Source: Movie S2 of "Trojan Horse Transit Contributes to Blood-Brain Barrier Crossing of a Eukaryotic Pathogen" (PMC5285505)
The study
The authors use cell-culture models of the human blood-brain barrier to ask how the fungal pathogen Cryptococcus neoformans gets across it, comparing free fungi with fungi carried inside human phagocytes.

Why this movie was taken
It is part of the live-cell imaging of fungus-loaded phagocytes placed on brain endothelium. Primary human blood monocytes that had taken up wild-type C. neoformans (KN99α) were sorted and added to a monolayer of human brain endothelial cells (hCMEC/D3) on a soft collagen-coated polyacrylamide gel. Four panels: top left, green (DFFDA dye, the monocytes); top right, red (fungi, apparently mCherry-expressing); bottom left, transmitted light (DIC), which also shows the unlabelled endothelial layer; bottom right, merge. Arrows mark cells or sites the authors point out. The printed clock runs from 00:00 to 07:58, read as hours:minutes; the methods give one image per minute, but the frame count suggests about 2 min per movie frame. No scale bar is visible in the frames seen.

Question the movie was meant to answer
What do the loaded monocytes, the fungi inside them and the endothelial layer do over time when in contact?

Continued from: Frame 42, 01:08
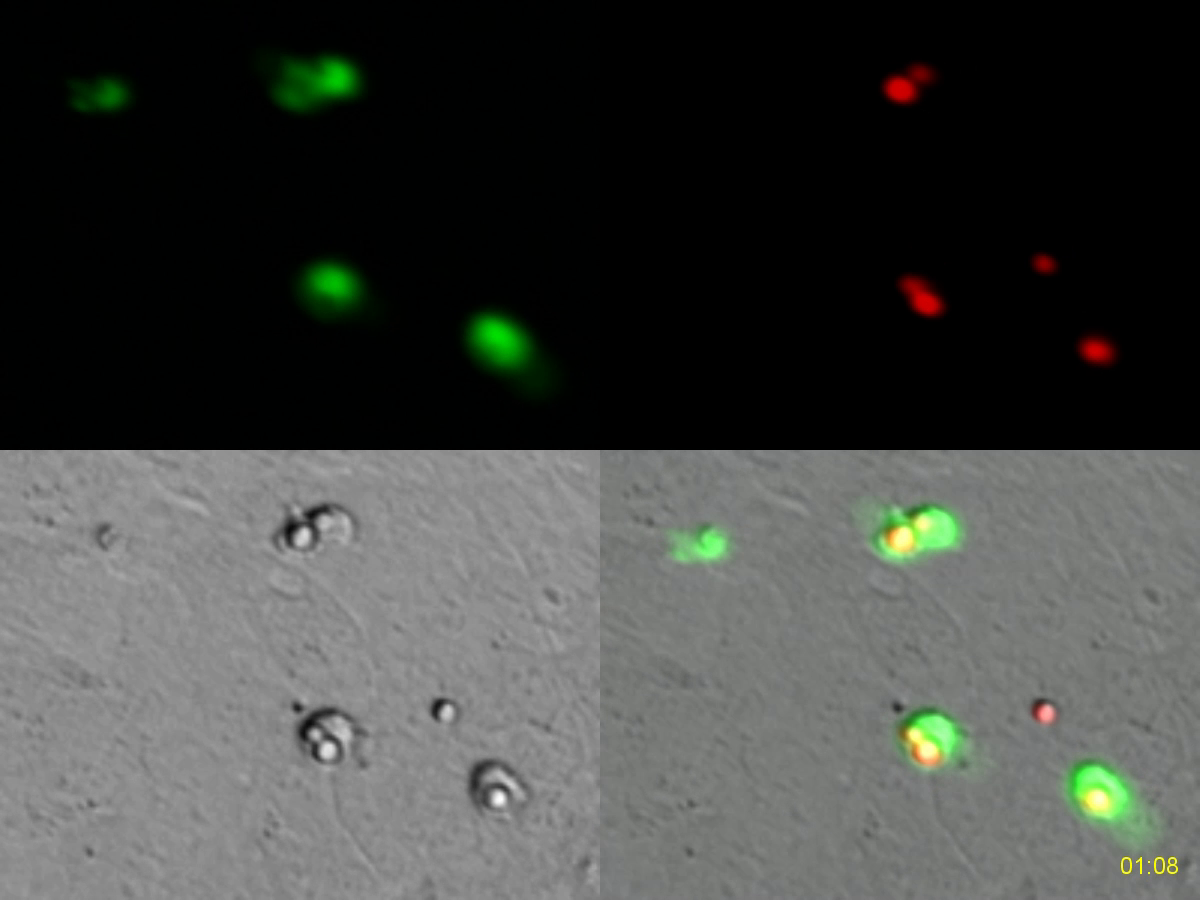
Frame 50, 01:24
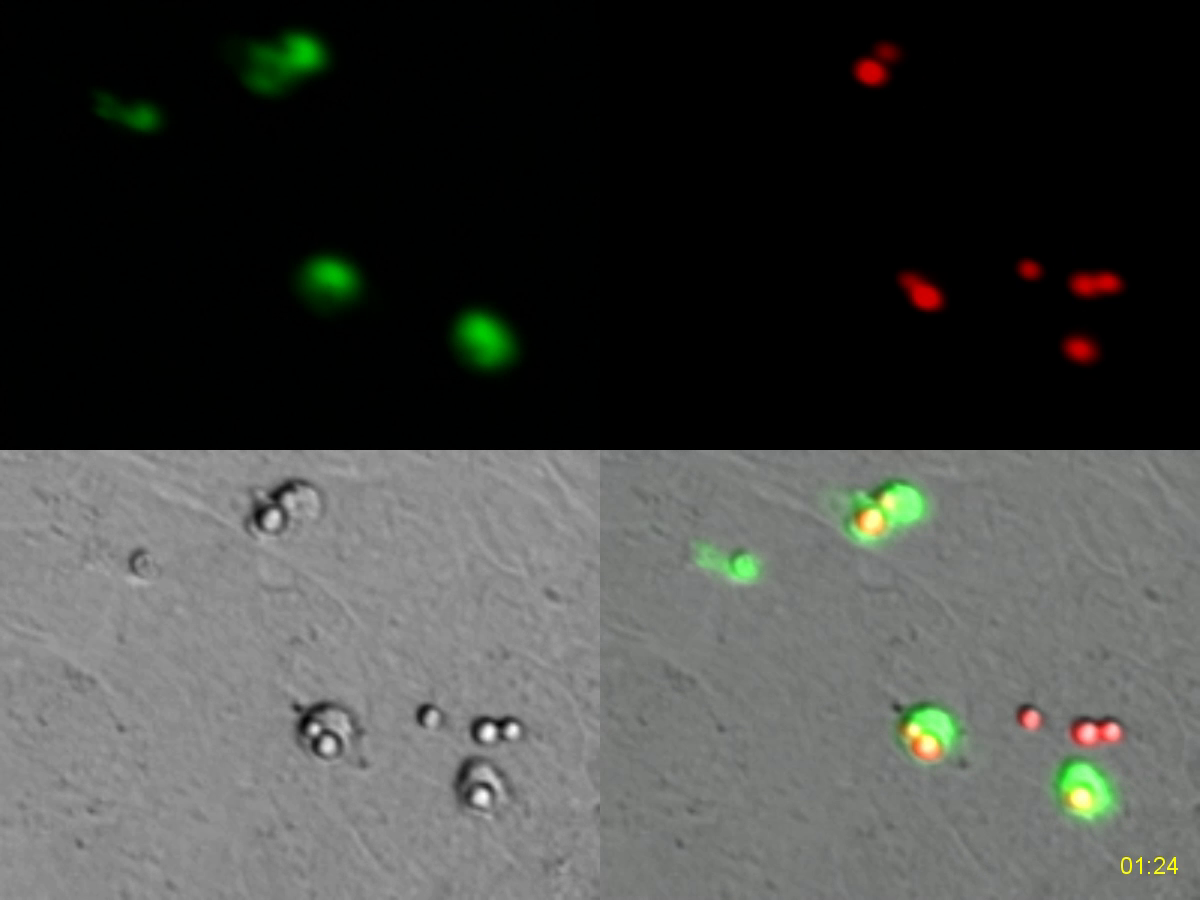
The monocytes are now parting ways, which makes active crawling more likely for some of them. The touching pair travels just over half a cell diameter toward its faint lobe, mostly after 01:14, carrying both fungi. This supports the lobe being a leading edge. The small cell without detectable mCherry moves the opposite way by more than one body width, its drawn-out DFFDA-labelled lobe now trailing like a tail (uropod) or adhesive tether. One uniform current over the fixed endothelium cannot drive both.

The dumbbell-shaped monocyte loses its visible lobe by 01:14 and rounds up around its yeast, probably by withdrawing the protrusion. Its small shift matches the free yeast's, so that could be drift. The arrowed monocyte ends almost where it began, no longer following the free yeast, and is probably anchored.

Another joined pair of free *Cryptococcus*, perhaps mother and bud, enters by 01:22 and swings round, covering about a monocyte diameter in two minutes, so it is probably rolling or drifting. It approaches the rounded monocyte, but no uptake is visible. Nor is any escape or crossing.

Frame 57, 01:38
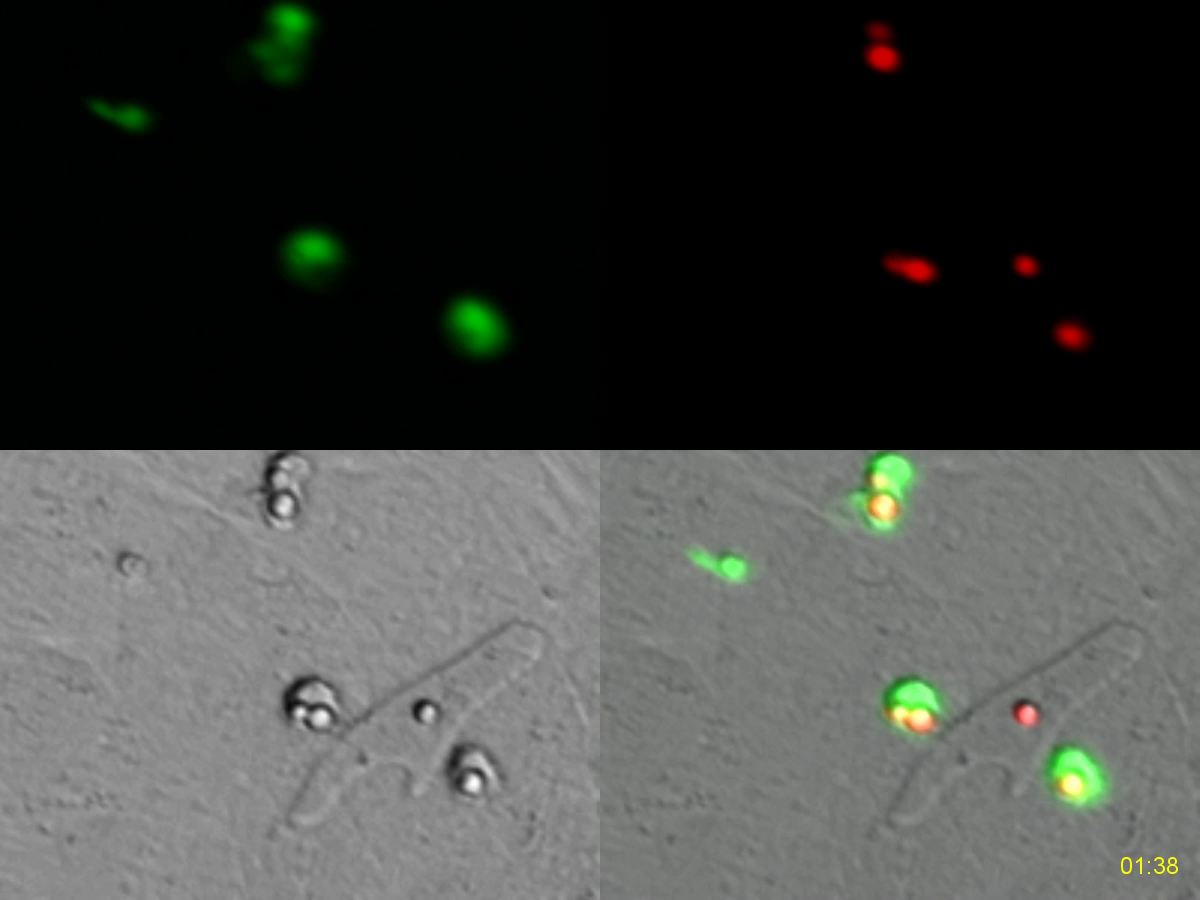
The monocytes keep their fungi but change how they move. The touching pair pivots steadily, its outer cell swinging round its partner, while its faint lobe shrinks on the side they are leaving. This weakens my reading of the lobe as a leading edge; it may be a withdrawing protrusion or tether. The arrowed monocyte travels nearly half a diameter, mostly after 01:34, so it was not firmly anchored; its joined fungi turn but stay with the DFFDA-positive cell.

The free joined *Cryptococcus* pair swings between the lone yeast and the rounded monocyte, then is gone by 01:34. That monocyte still shows one yeast, so the pair probably drifted off rather than being engulfed.

By 01:36 a large, thin, unlabelled, branched body sweeps in, far too fast to crawl, probably a detached endothelial cell or its ghost. It or its accompanying flow could have nudged the monocytes. The endothelium beneath shows no gap, and no crossing is evident.

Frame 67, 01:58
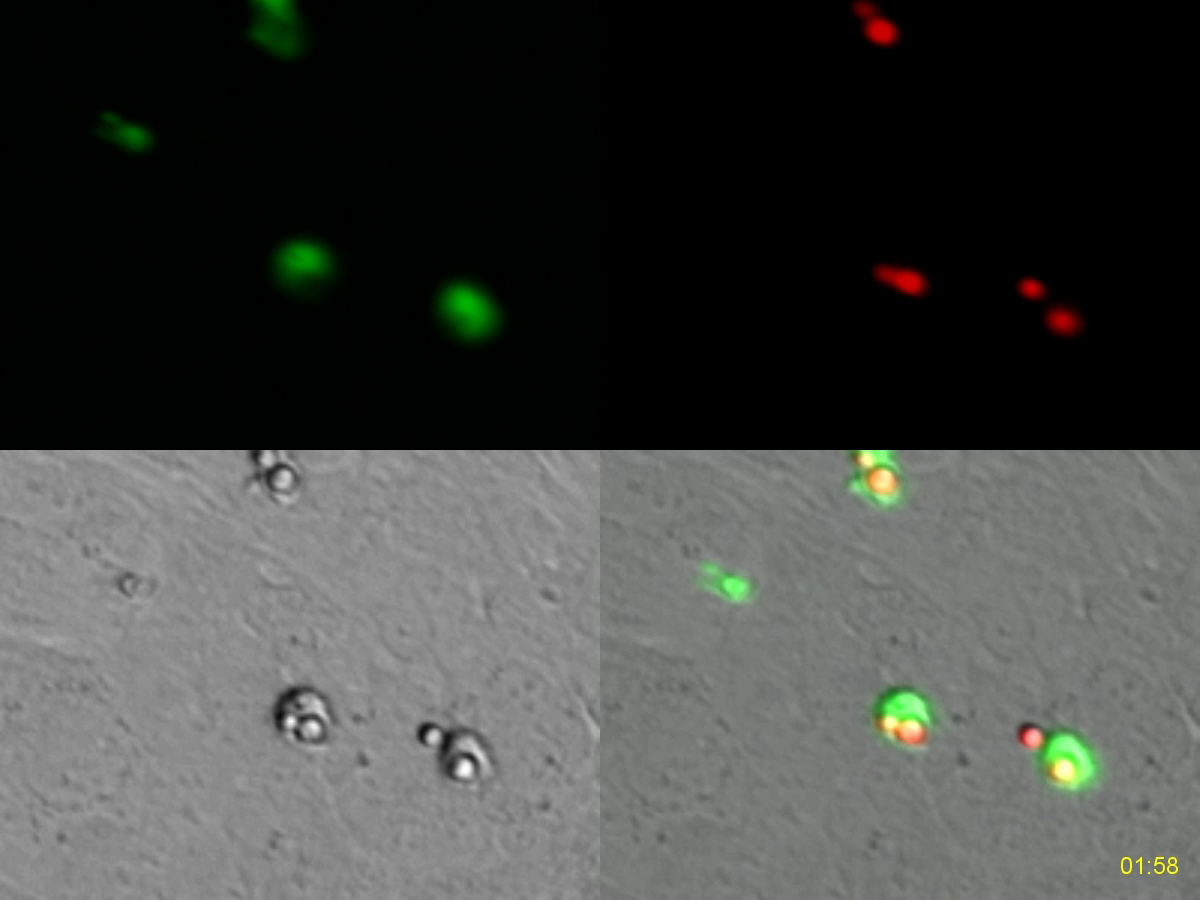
The rounded monocyte and the free yeast have come together, so a loaded phagocyte now meets a second fungus. The monocyte does its share mostly between 01:44 and 01:52, moving about a quarter of its diameter toward the yeast, which moves the opposite way in early and late steps. Opposite movements over a fixed endothelium cannot come from one uniform current, so the monocyte is probably crawling, though a chance meeting is as likely as attraction. By 01:58 the two touch, but the yeast stays outside the DFFDA outline: contact, not uptake. In other work, the cryptococcal capsule hinders engulfment unless opsonins help.

The touching pair keeps moving toward the field edge with both fungi, and its outer cell is leaving view. The arrowed monocyte shifts slightly, its joined fungi still inside. The small cell without detectable mCherry moves nearly a body width, and its tail splits into two strands, perhaps retraction fibres.

The detached branched body drifts away by 01:48, leaving the endothelium visibly intact. No escape or crossing is evident.

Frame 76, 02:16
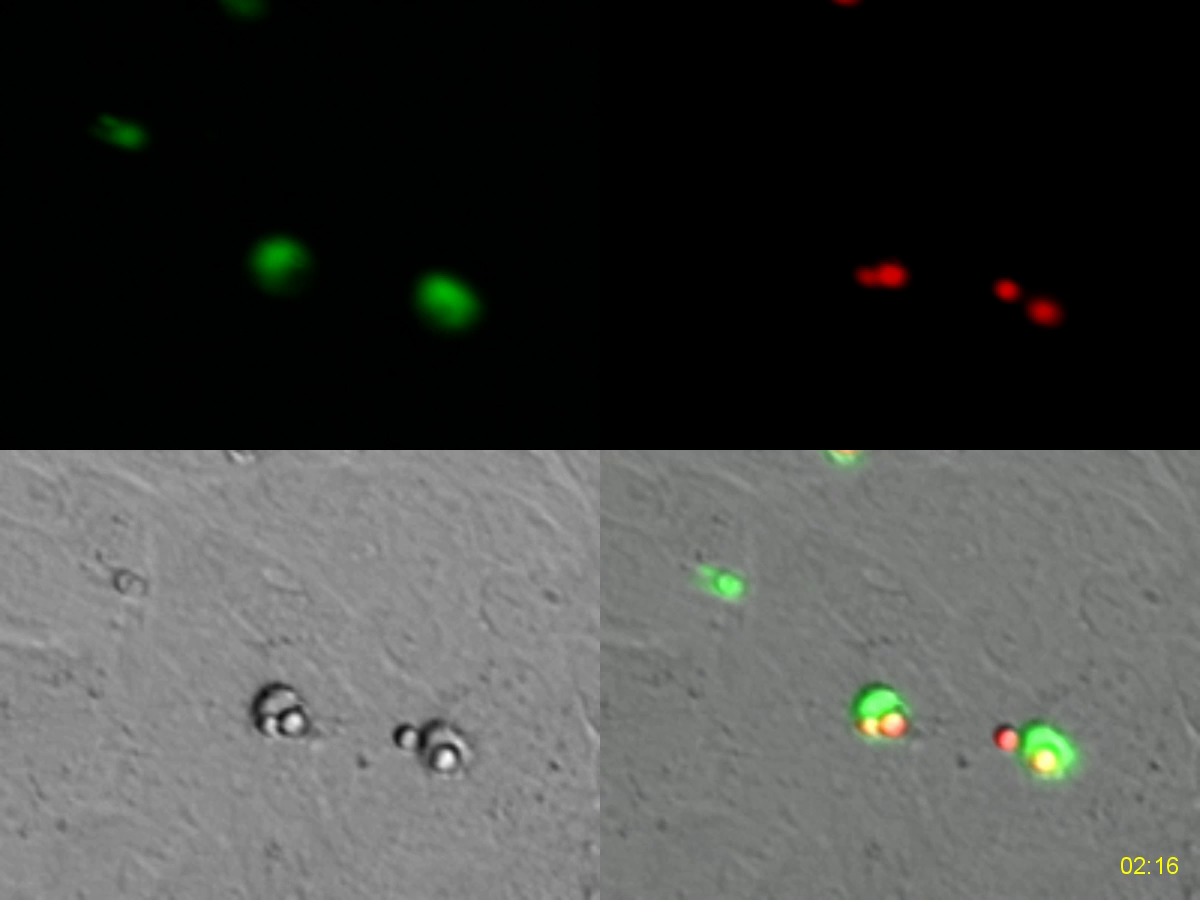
The loaded monocytes and the free yeast are shifting together again over a fixed endothelium, so passive drift may explain much of this movement. The arrowed monocyte travels about 0.4 of its diameter, steadily, and the free yeast, which cannot crawl, goes equally far the same way. My earlier case for crawling by the rounded monocyte gains no support here.

That monocyte and the yeast keep their spacing while the yeast swings slightly around it. This suggests the yeast is lightly stuck to its surface, though shared drift could also keep them together. After some 18 minutes of contact it is still outside the DFFDA outline, so there is no uptake.

The touching pair goes farther and on a different heading, and has almost left view with its remaining visible fungus, so some active crawling is still likely there. The small cell without detectable mCherry hardly moves, perhaps held by its two trailing strands.

Inside the arrowed monocyte the joined fungi turn slightly but stay together. No escape, endothelial gap or crossing is evident.

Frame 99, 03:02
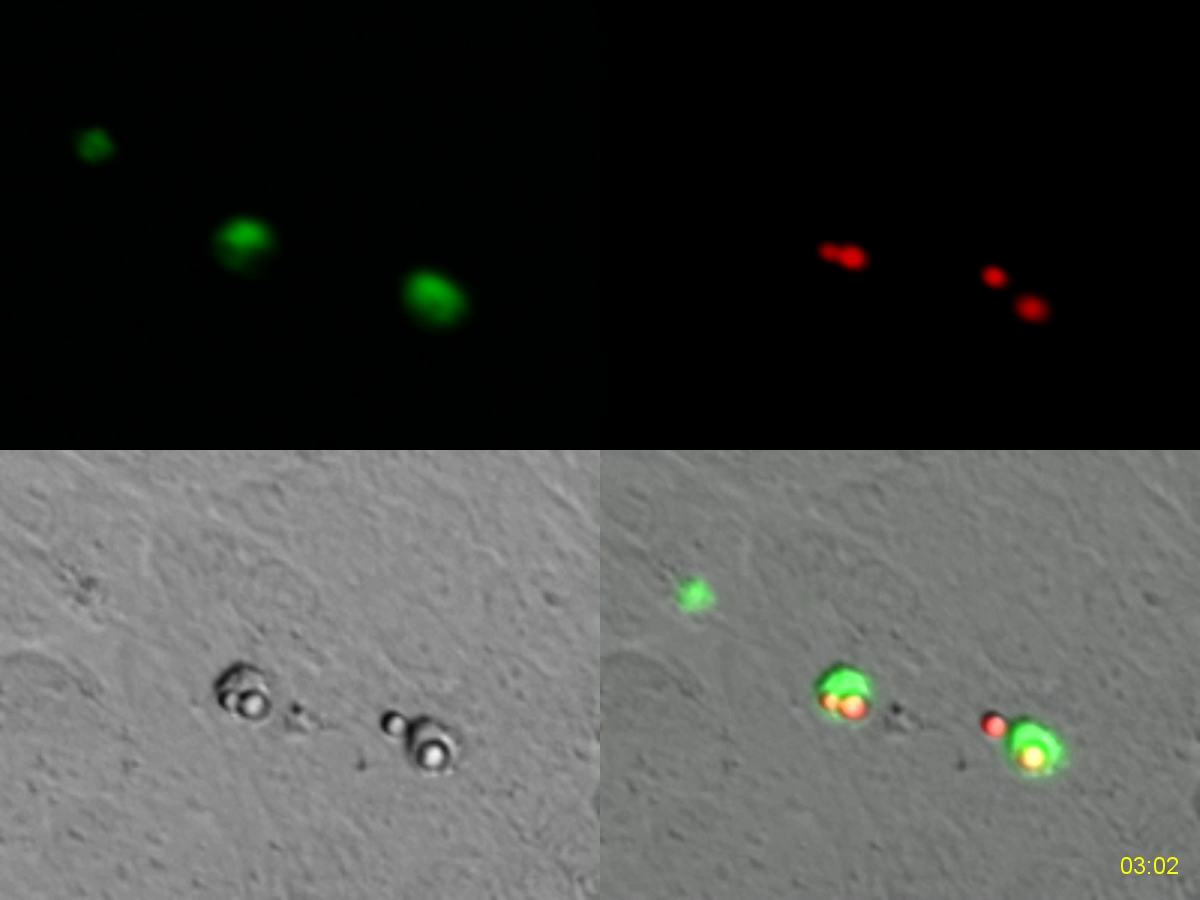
The arrowed monocyte is now probably crawling. It carries its joined fungi about two-thirds of its diameter, fastest after 02:38, while the free yeast goes about half as far and the rounded monocyte less. As it withdraws it uncovers a faint granular patch, without DFFDA or mCherry, beside a dark speck that was already fixed on the endothelium before the monocyte passed over it. The patch may be membrane shed from an adhesive rear, or debris caught there.

The small cell without detectable mCherry travels nearly a body width toward its two strands, which vanish as it rounds up by 02:54. This corrects my trailing-tail reading: they may have been anchors or protrusions that the body drew itself toward. It keeps DFFDA but loses most of its DIC relief, as expected from flattening, a focal shift or slipping beneath the endothelium; these views cannot decide.

The free yeast swings one way and back around the rounded monocyte, so it is probably tethered, still without uptake. The last of the touching pair leaves view. No fungal escape or endothelial gap is evident.

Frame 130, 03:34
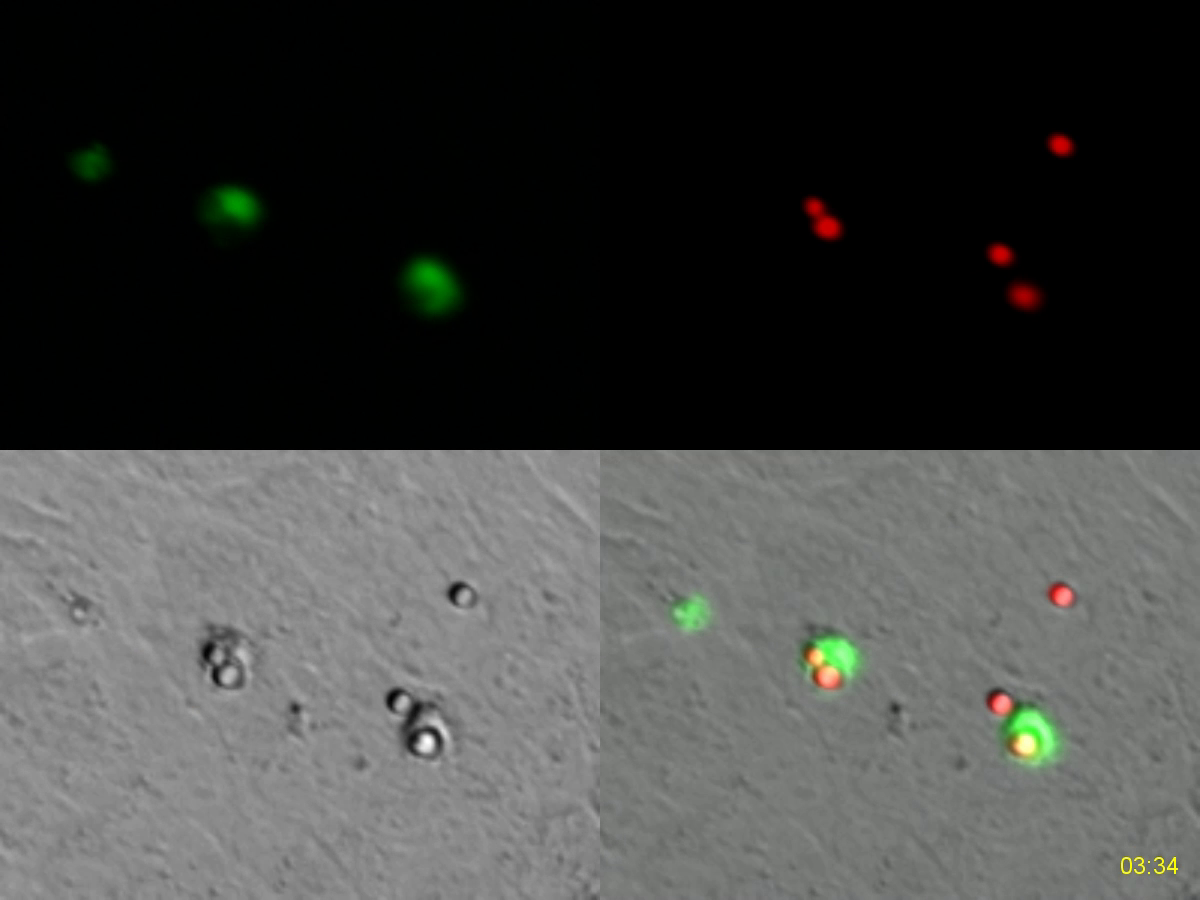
The arrowed monocyte carries its joined fungi onward, then slows and starts vigorous membrane activity against the endothelium. It travels about two-thirds of its diameter, mostly before 03:22, outpacing the free yeast, while the small cell without detectable mCherry moves roughly the opposite way, so crawling remains likely.

Around 03:26 the authors' arrows bracket its advancing edge; in a companion movie they use such arrows for membrane activity that precedes transmigration. By 03:34 its crisp DIC rim has turned ragged, with a dark granular fringe extending beyond the DFFDA signal. The rounded monocyte stays just as crisp, so this is a change in the arrowed cell and not in focus. It may be ruffling, flattening or probing for a place to push into the endothelium. Retained DFFDA argues against lysis.

The fungi pivot, and the larger lies at the cell's trailing edge, where DFFDA is weak. The bulky phagosome probably displaces cytoplasm there; the pair remains with its host, so expulsion is not shown.

The free yeast swings further around the rounded monocyte without uptake. Another free yeast arrives by 03:34, away from every monocyte. No crossing is established.

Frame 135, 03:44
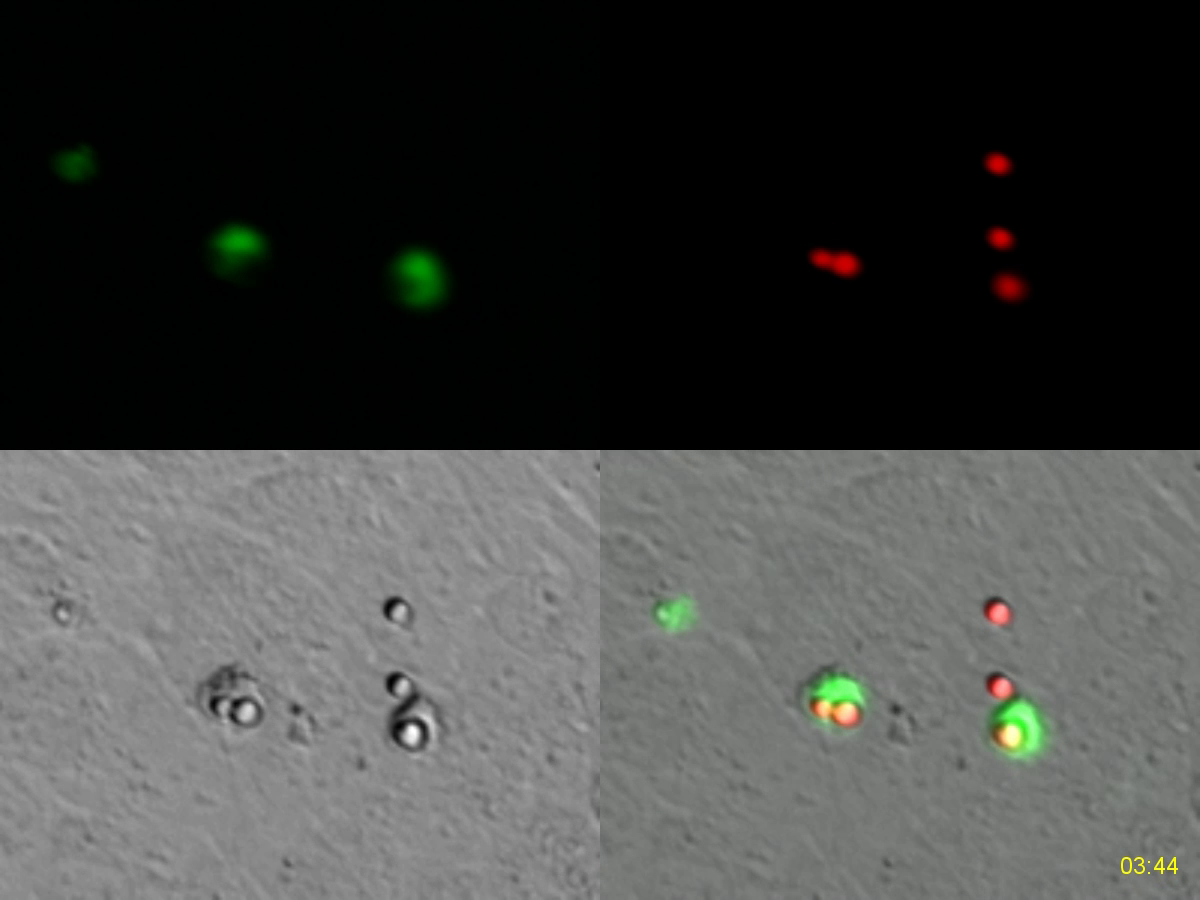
The arrowed monocyte turns back and crawls off with its fungi, so it has not settled at one crossing site. It moves steadily by about 0.6 of its diameter, while the rounded monocyte and its attached yeast make small shifts roughly the opposite way. No shared current explains that. The ragged fringe now trails and travels with the cell. This weakens my suggestion that it was starting to push into the endothelium, because an embedded protrusion should resist withdrawal; ruffles or retracting membrane fit better.

The joined fungi swing through roughly 45° and now lie side by side at the new front, while the fringe and brightest DFFDA keep their places, so the phagosome is probably turning inside the cell. They remain with the host.

The newly arrived free yeast jumps more than a monocyte diameter by 03:36, then nearly stops, perhaps caught on the endothelium. The flattened-looking small cell creeps about a third of its width. No uptake, escape or crossing is evident.

